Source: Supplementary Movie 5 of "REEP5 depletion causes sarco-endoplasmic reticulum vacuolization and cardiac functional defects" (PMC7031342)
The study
REEP5 is a membrane protein of the sarco-endoplasmic reticulum, the internal membrane network that handles calcium in muscle cells. The authors reduce or remove it in cultured mouse heart cells, in mice and in zebrafish embryos, and examine what it does in the heart.

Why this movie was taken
It belongs to a dose series in which zebrafish embryos were injected at the one-cell stage with Cas9 and a guide RNA (gRNA) against reep5, at 1X, 2X or 3X amounts; uninjected or control embryos were filmed for comparison. This embryo received the 2X dose and was filmed alive at 96 hours post fertilization. It is an injected (F0) animal, not a germline mutant line. Single-panel bright-field movie of the heart region, with no fluorescent marker, so colours carry no label information. The paper's bright-field zebrafish movies were taken on a Zeiss AXIO Zoom V16 at 63x. 123 frames; frame interval, scale and viewing side are not stated for this movie, and no clock is printed.

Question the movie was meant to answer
What are the shape and beating of the heart like in an embryo given this dose of reep5 gRNA?

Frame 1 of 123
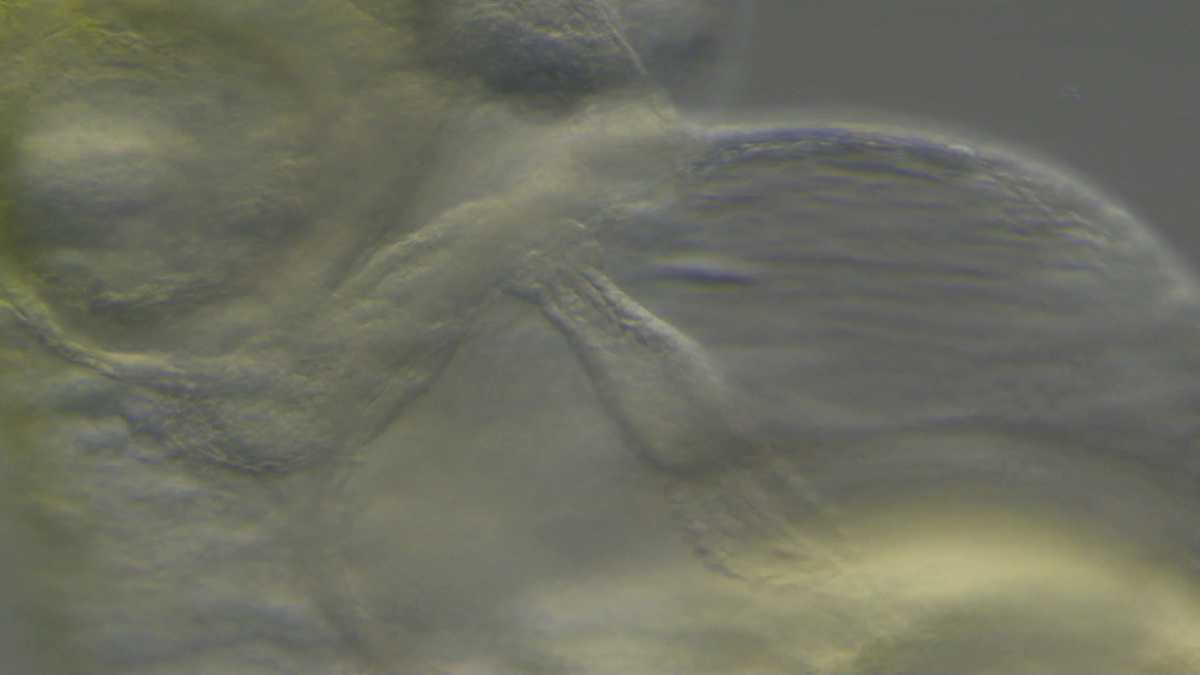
The system is the heart of a four-day zebrafish larva. Blood normally returns over the yolk into the thin-walled atrium, crosses the atrioventricular canal into the thicker ventricle, and leaves through the outflow tract toward the gills and head. By this age the chambers normally lie looped side by side in a snug pericardial sac. Each beat depends on the sarcoplasmic reticulum of the heart muscle cells releasing calcium to trigger contraction and pumping it back to allow relaxation. REEP5 sits in that membrane, so the experiment asks whether disrupting its gene alters heart shape and beating. An injected F0 animal is probably a mosaic of edited and unedited cells.

This heart already looks abnormal. Clear fluid appears to distend the pericardium, whose thin outer wall bulges outward as a large dome, consistent with severe edema. Across this space the heart runs as one nearly straight tube from the yolk to the underside of the head, as if it had not looped. A rounded shoulder divides it: the thin, rough part beside the yolk is probably the inflow and atrium, and the smoother, thicker-walled segment tapering to the head is probably the ventricle and outflow. The band of tissue beyond the head attachment shows no paired walls around a lumen, so it is probably the floor of the head and back wall of the sac. No dense pool of blood cells is obvious. Weak pumping could cause the edema, but fluid could also stretch the heart secondarily. One frame cannot show whether it beats.

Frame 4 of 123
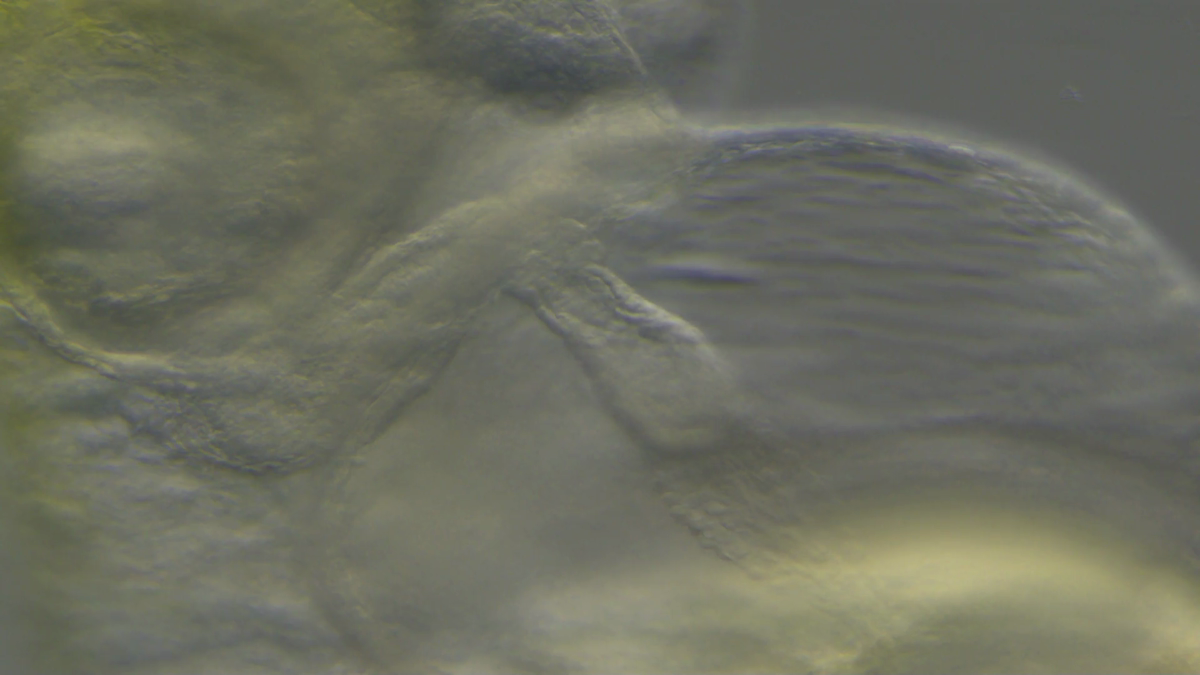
The heart is beating: the tube between the yolk and the head moves on its own while the pericardial wall and head stay almost still, which rules out movement of the whole larva. Tissue of the yolk-side part, the presumed atrium and inflow, crumples and draws toward the head, and the rounded shoulder follows. The segment between shoulder and head, the presumed ventricle, becomes about a tenth shorter and about a tenth wider. Its opening travels: the middle widens first, and the narrow, folded end at the head springs open last.

Muscle cells in the yolk-side part are probably contracting and pushing fluid toward the head, filling the segment ahead of them, although lengthwise contraction of that segment could also draw the shoulder up and broaden it. No stream of blood cells reveals whether this movement drives forward flow. At least some of these cells must therefore still couple calcium release to contraction.

The presumed ventricle so far widens rather than squeezes. It may simply be awaiting its turn, since the ventricle normally contracts after the atrium; a full cycle is needed to tell. The tissue band along the head stays motionless, as expected if it is not heart.

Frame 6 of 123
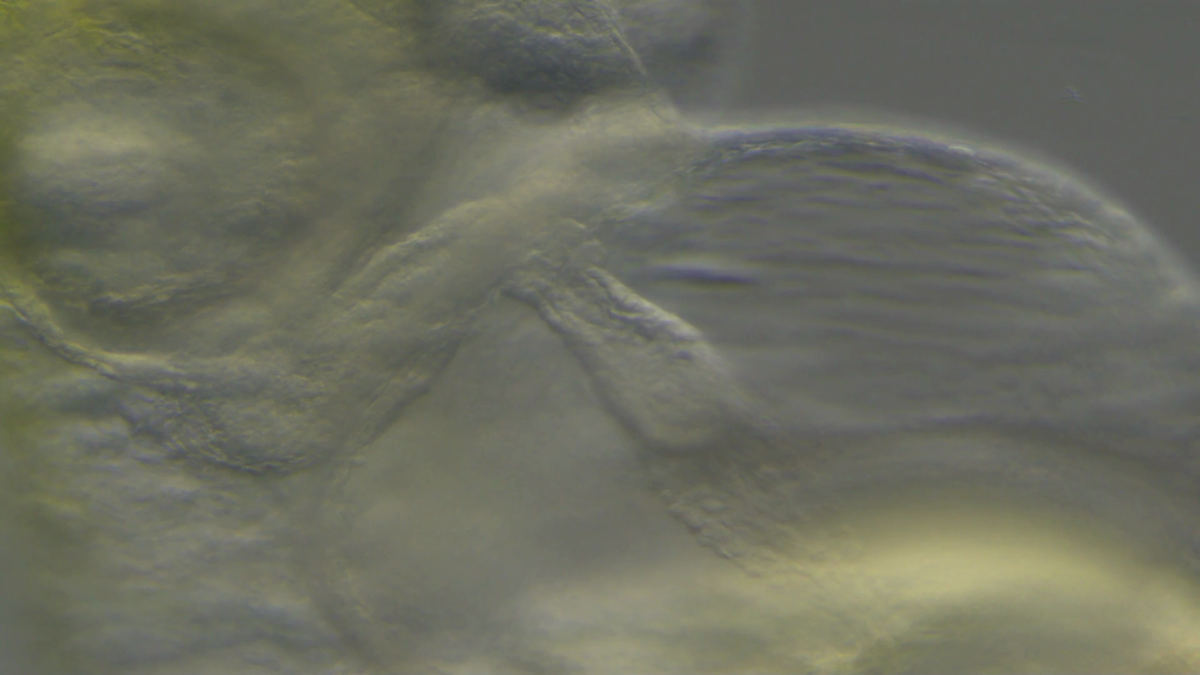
The heart is near the end of its shortening: the shoulder creeps only slightly further toward the head, and the inflow wall beyond it stays crumpled and drawn in. The middle of the presumed ventricle keeps its full width, so filling from the yolk side has probably nearly stopped. Its narrow end at the head, the last part to open, is already the first to start closing again.

That closure could be the start of contraction in the muscle cells near the outflow, fluid passing on into the outflow, or stretched wall recoiling once the push from the atrium fades. A small passive swing of a slender tube suspended in fluid could add to it. There is no squeeze of the whole segment.

The presumed ventricle therefore shows no obvious contraction of its own yet. A normal delay at the atrioventricular canal remains possible, so this is not yet evidence of ventricular failure or conduction block.

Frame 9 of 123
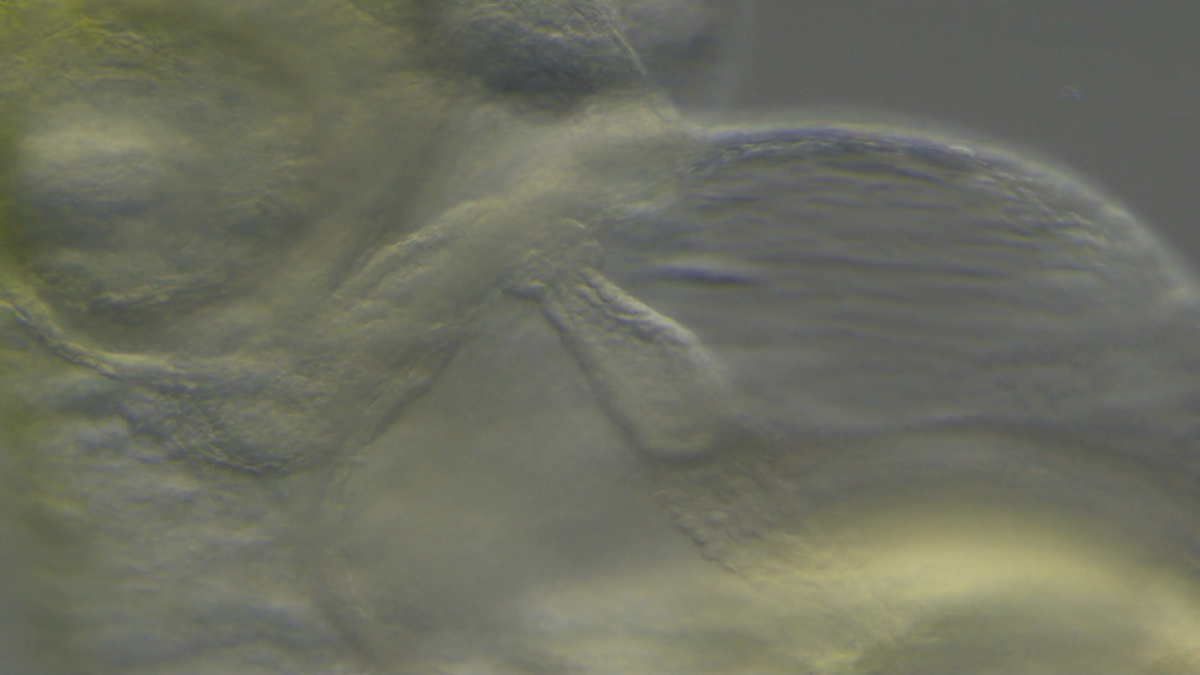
The segment between shoulder and head, the presumed ventricle, narrows from its head end, so the beat has moved into a new phase. The two walls there draw together and reach their narrowest while the middle of the segment still holds its width; the middle begins to narrow only at the end of this interval. The rounded shoulder slips slightly back toward the yolk, so the tube begins to regain length, although the inflow wall is still crumpled.

This narrowing therefore spreads from the head toward the yolk, opposite to the way the opening spread. A normal forward beat would instead squeeze from the canal toward the outflow. Stretched wall recoiling and fluid draining back toward the yolk would fit, as would muscle cells near the outflow contracting first. Some fluid could also leave forward through the outflow; no blood cells reveal which.

The segment mainly returns to a longer, thinner shape, with no collapse of its lumen, so an active ventricular squeeze is not evident here.

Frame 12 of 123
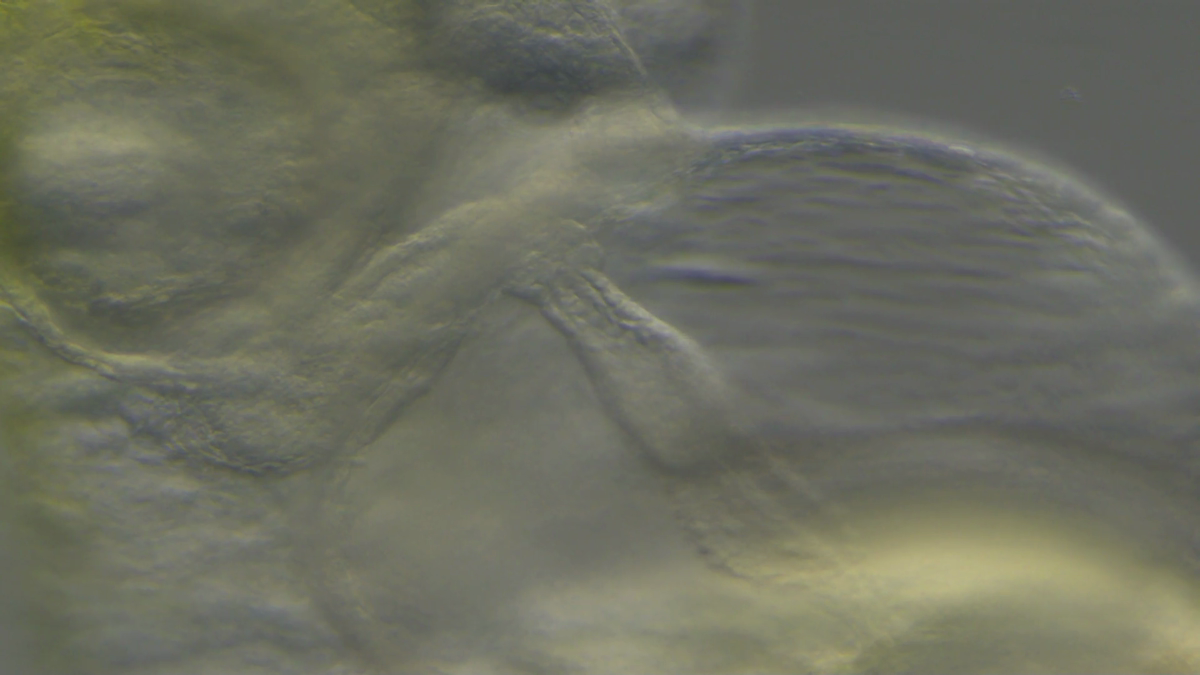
The yolk-side part, presumed atrium and inflow, is now probably relaxing and refilling, while the narrowing of the segment ahead of it spreads from the head end into the middle. The rounded shoulder slips further toward the yolk. Beyond it, the wall of the inflow part changes from a rough, crumpled edge to a smoother contour that bulges outward, and fine streaks appear along the tube's axis. Such streaks would suit a thin wall drawn out lengthwise as its muscle cells release tension, although the wall could also have tilted or moved into focus.

The inflow expands just as the presumed ventricle becomes longer and thinner. Some fluid may therefore be returning to the inflow rather than all passing forward, although veins could also be refilling it; no blood cells show the direction.

The presumed ventricle has now gone through one whole atrial cycle changing shape in step with the atrium, without a separate squeeze that clearly empties it.

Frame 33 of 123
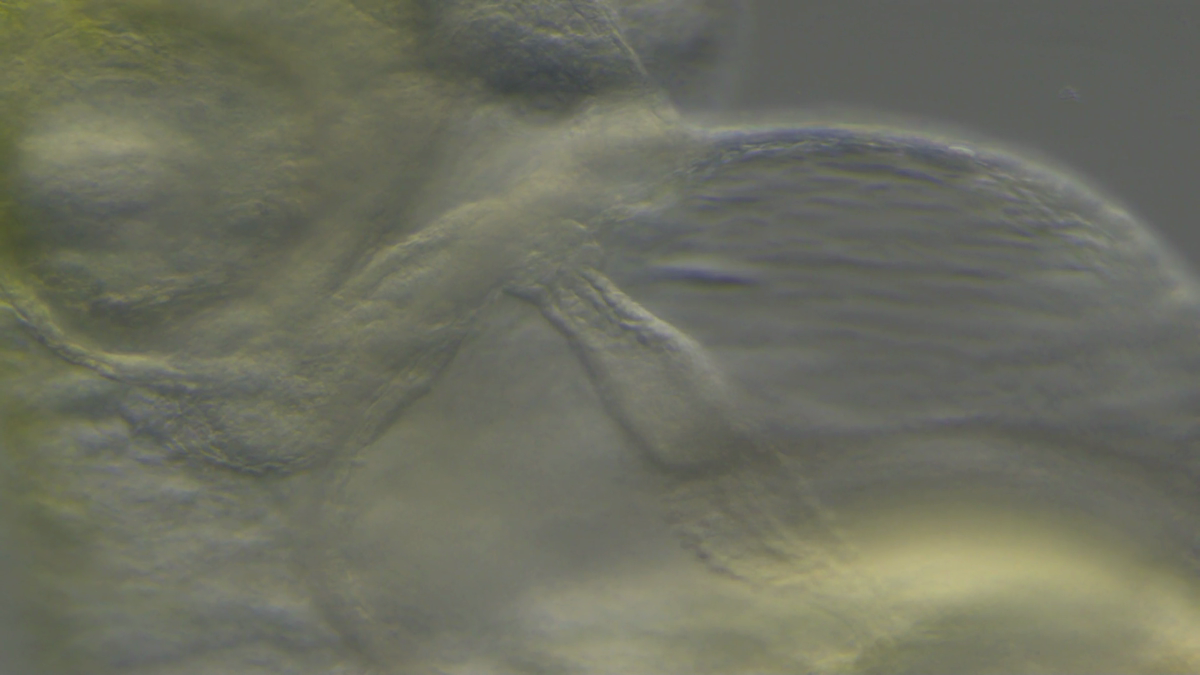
The presumed atrium and inflow beat rhythmically: two more beats return the heart almost exactly to its lengthened, narrow state, so the earlier shortening was part of a regular beat, repeating about every 11 frames. The inflow wall near the yolk crumples first, then the rounded shoulder draws toward the head while the segment there widens. That segment later narrows from its head end as the tube lengthens again. This repeated order supports a beat starting at the yolk side, where pacemaker cells lie in other zebrafish hearts, in a ring at the atrial inflow (PMC8487553).

Shortening takes three to four frames, the heart stays short for about three, and lengthening fills the rest. The inflow stays crumpled for most of the cycle and expands only briefly. Slow calcium reuptake into the sarcoplasmic reticulum could delay relaxation, but an almost empty atrium with little venous return would look the same, so this asymmetry alone does not show a REEP5 effect.

The presumed ventricle shows no separate squeeze in either beat, making a simple atrioventricular delay unlikely. Conduction block or weak ventricular muscle are possible. The pericardial swelling and stretched heart persist.

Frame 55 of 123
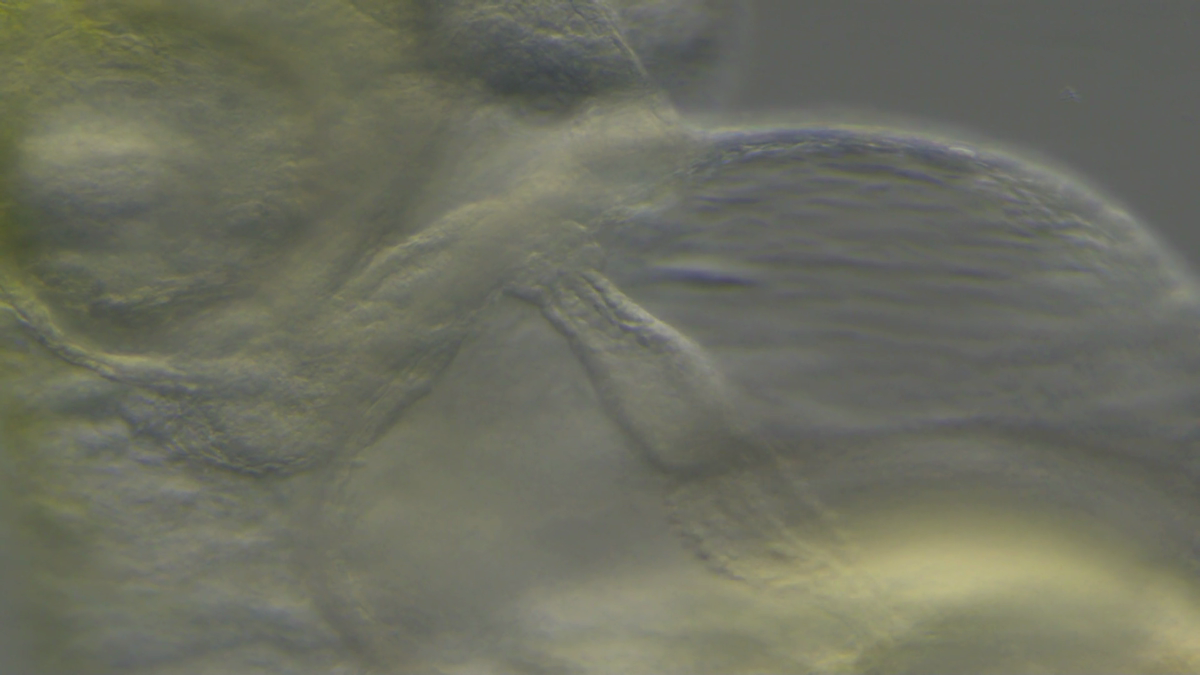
The presumed atrium keeps a steady rhythm with no sign of fatigue: two periods of about 11 frames bring the heart back to almost exactly the same lengthened, narrow state. In each beat, the inflow wall near the yolk crumples first and the rounded shoulder rises toward the head within about three to four frames. The segment ahead of it widens, then narrows from its head end as the tube slowly lengthens. This repeatability suggests a stable pacemaker and calcium release and reuptake good enough to reset these muscle cells before each beat, perhaps helped by unedited cells or residual REEP5.

The presumed ventricle shows no squeeze of its own in either of these beats, so it is not simply answering every second atrial beat. It is stretched and released in step with the atrium, which suggests a chamber moved passively, although contraction hidden within that cycle cannot be excluded. The swollen pericardium and stretched heart look unchanged, as expected over so few beats.

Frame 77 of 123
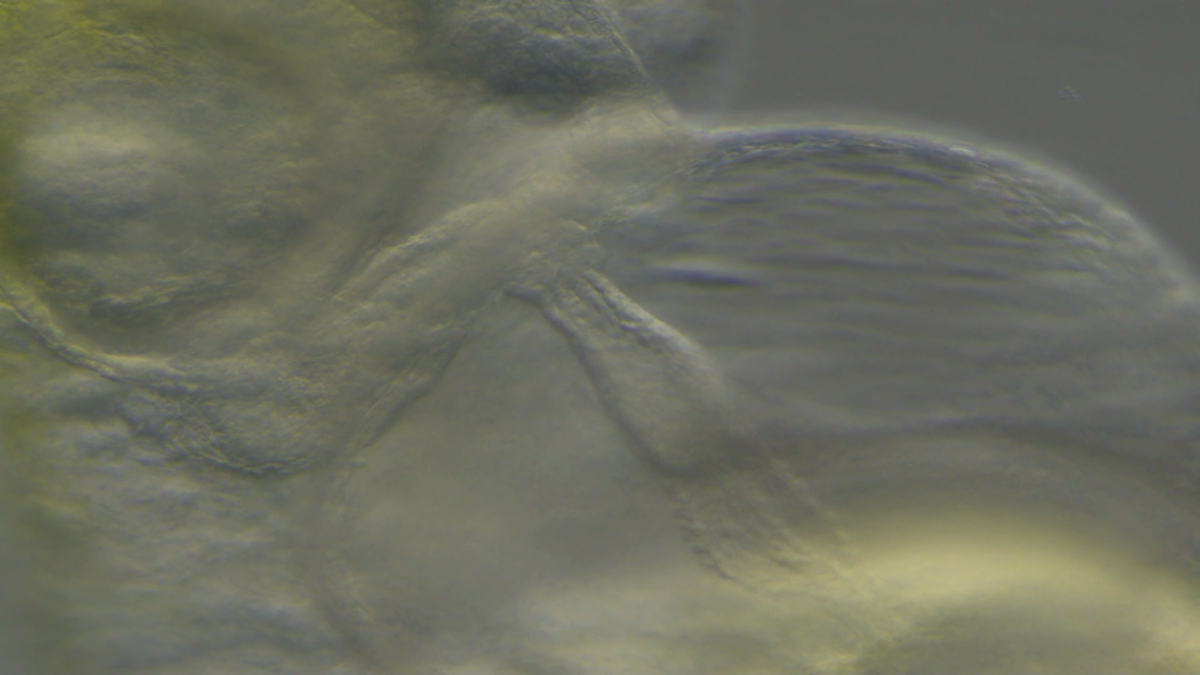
The presumed atrium keeps the same rhythm and repeats its movement over two more periods of about 11 frames, ending in almost the same lengthened, narrow state. Pacemaking and the calcium cycle therefore remain steady, with no sign of fatigue or progressive dilation. In the latest beat, the yolk-side wall again roughens first, and within three to four frames the shoulder draws toward the head as the adjoining segment opens. That segment then narrows from its head end as the tube slowly lengthens.

The stroke looks small. The presumed ventricle becomes about a tenth shorter and a tenth wider, so its outline area changes by only a few per cent: it mostly changes shape rather than emptying. Each beat probably displaces little fluid, perhaps because edema has stretched the wall or because its muscle cells are weak, although a single view cannot give volume.

The presumed ventricle again shows no squeeze of its own in either beat, as in the beats before.

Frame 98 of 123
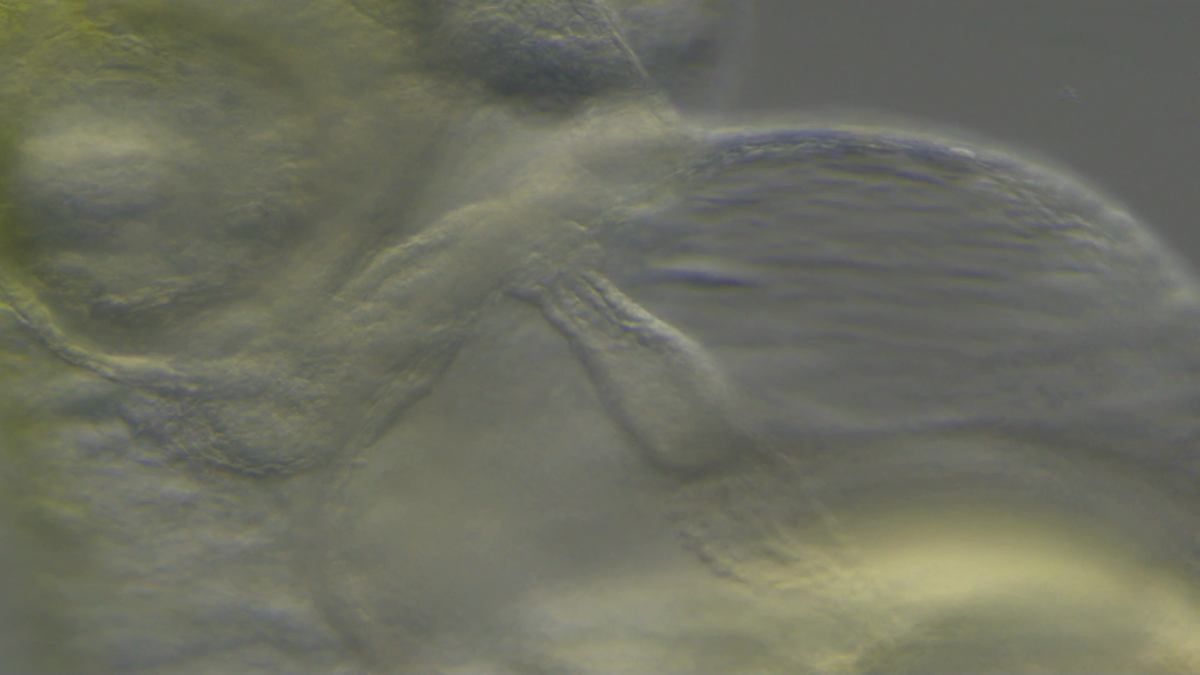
The presumed atrium beats on at the same pace, with another two periods of about 11 frames and no visible loss of stroke. The inflow wall near the yolk again crumples first, the shoulder draws up as the segment toward the head opens, and that segment then narrows while the tube lengthens more slowly. The heart returns to nearly its previous lengthened, narrow state, so its muscle cells still recover from each contraction before the next.

The presumed ventricle shows no squeeze of its own in either beat. The lumen still shows no obvious stream of blood cells, so this regular atrial rhythm probably supports little circulation. In other zebrafish heart mutants, embryos survive for several days without circulation because oxygen arrives by passive diffusion (PMC7969590), which could explain how this heart keeps beating despite its poor form. The pericardial swelling and stretched heart are unchanged.

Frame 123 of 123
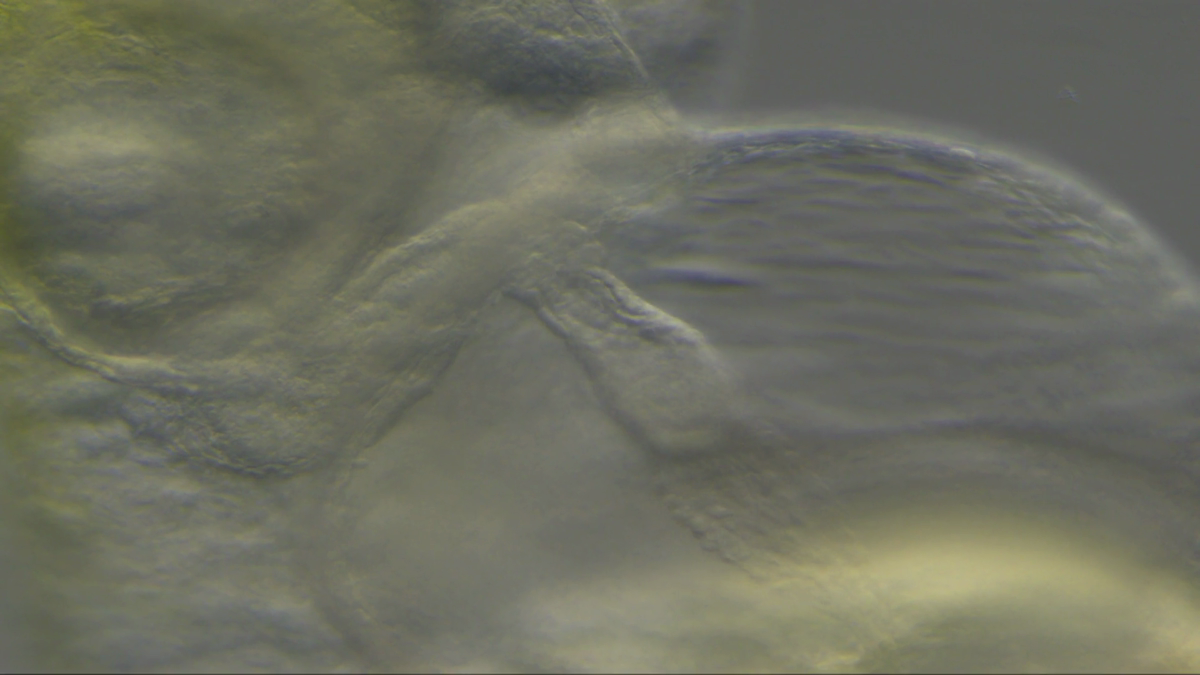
The presumed atrium ends the movie in mid-beat, not at rest. Two more full beats have passed and a third has begun: the tube is shortened again, with the shoulder drawn toward the head and the adjoining segment open, so the difference from the previous lengthened state is only a change of phase. From a similarly shortened state 11 frames earlier, that segment narrowed from its head end and the tube lengthened over about seven frames, then shortened again within about three. Pacemaking and calcium handling therefore still sustain a regular beat from the yolk side.

The presumed ventricle again shows no squeeze of its own in either full beat, and no beat so far has been dropped or has differed clearly from its neighbours.

Overall, this embryo has a stretched, unlooped, nearly straight heart in a swollen pericardium, with a rhythmic atrium and little visible ventricular work. That fits impaired heart development or function after reep5 targeting, but one F0 animal cannot separate direct muscle effects from edema or injection toxicity.

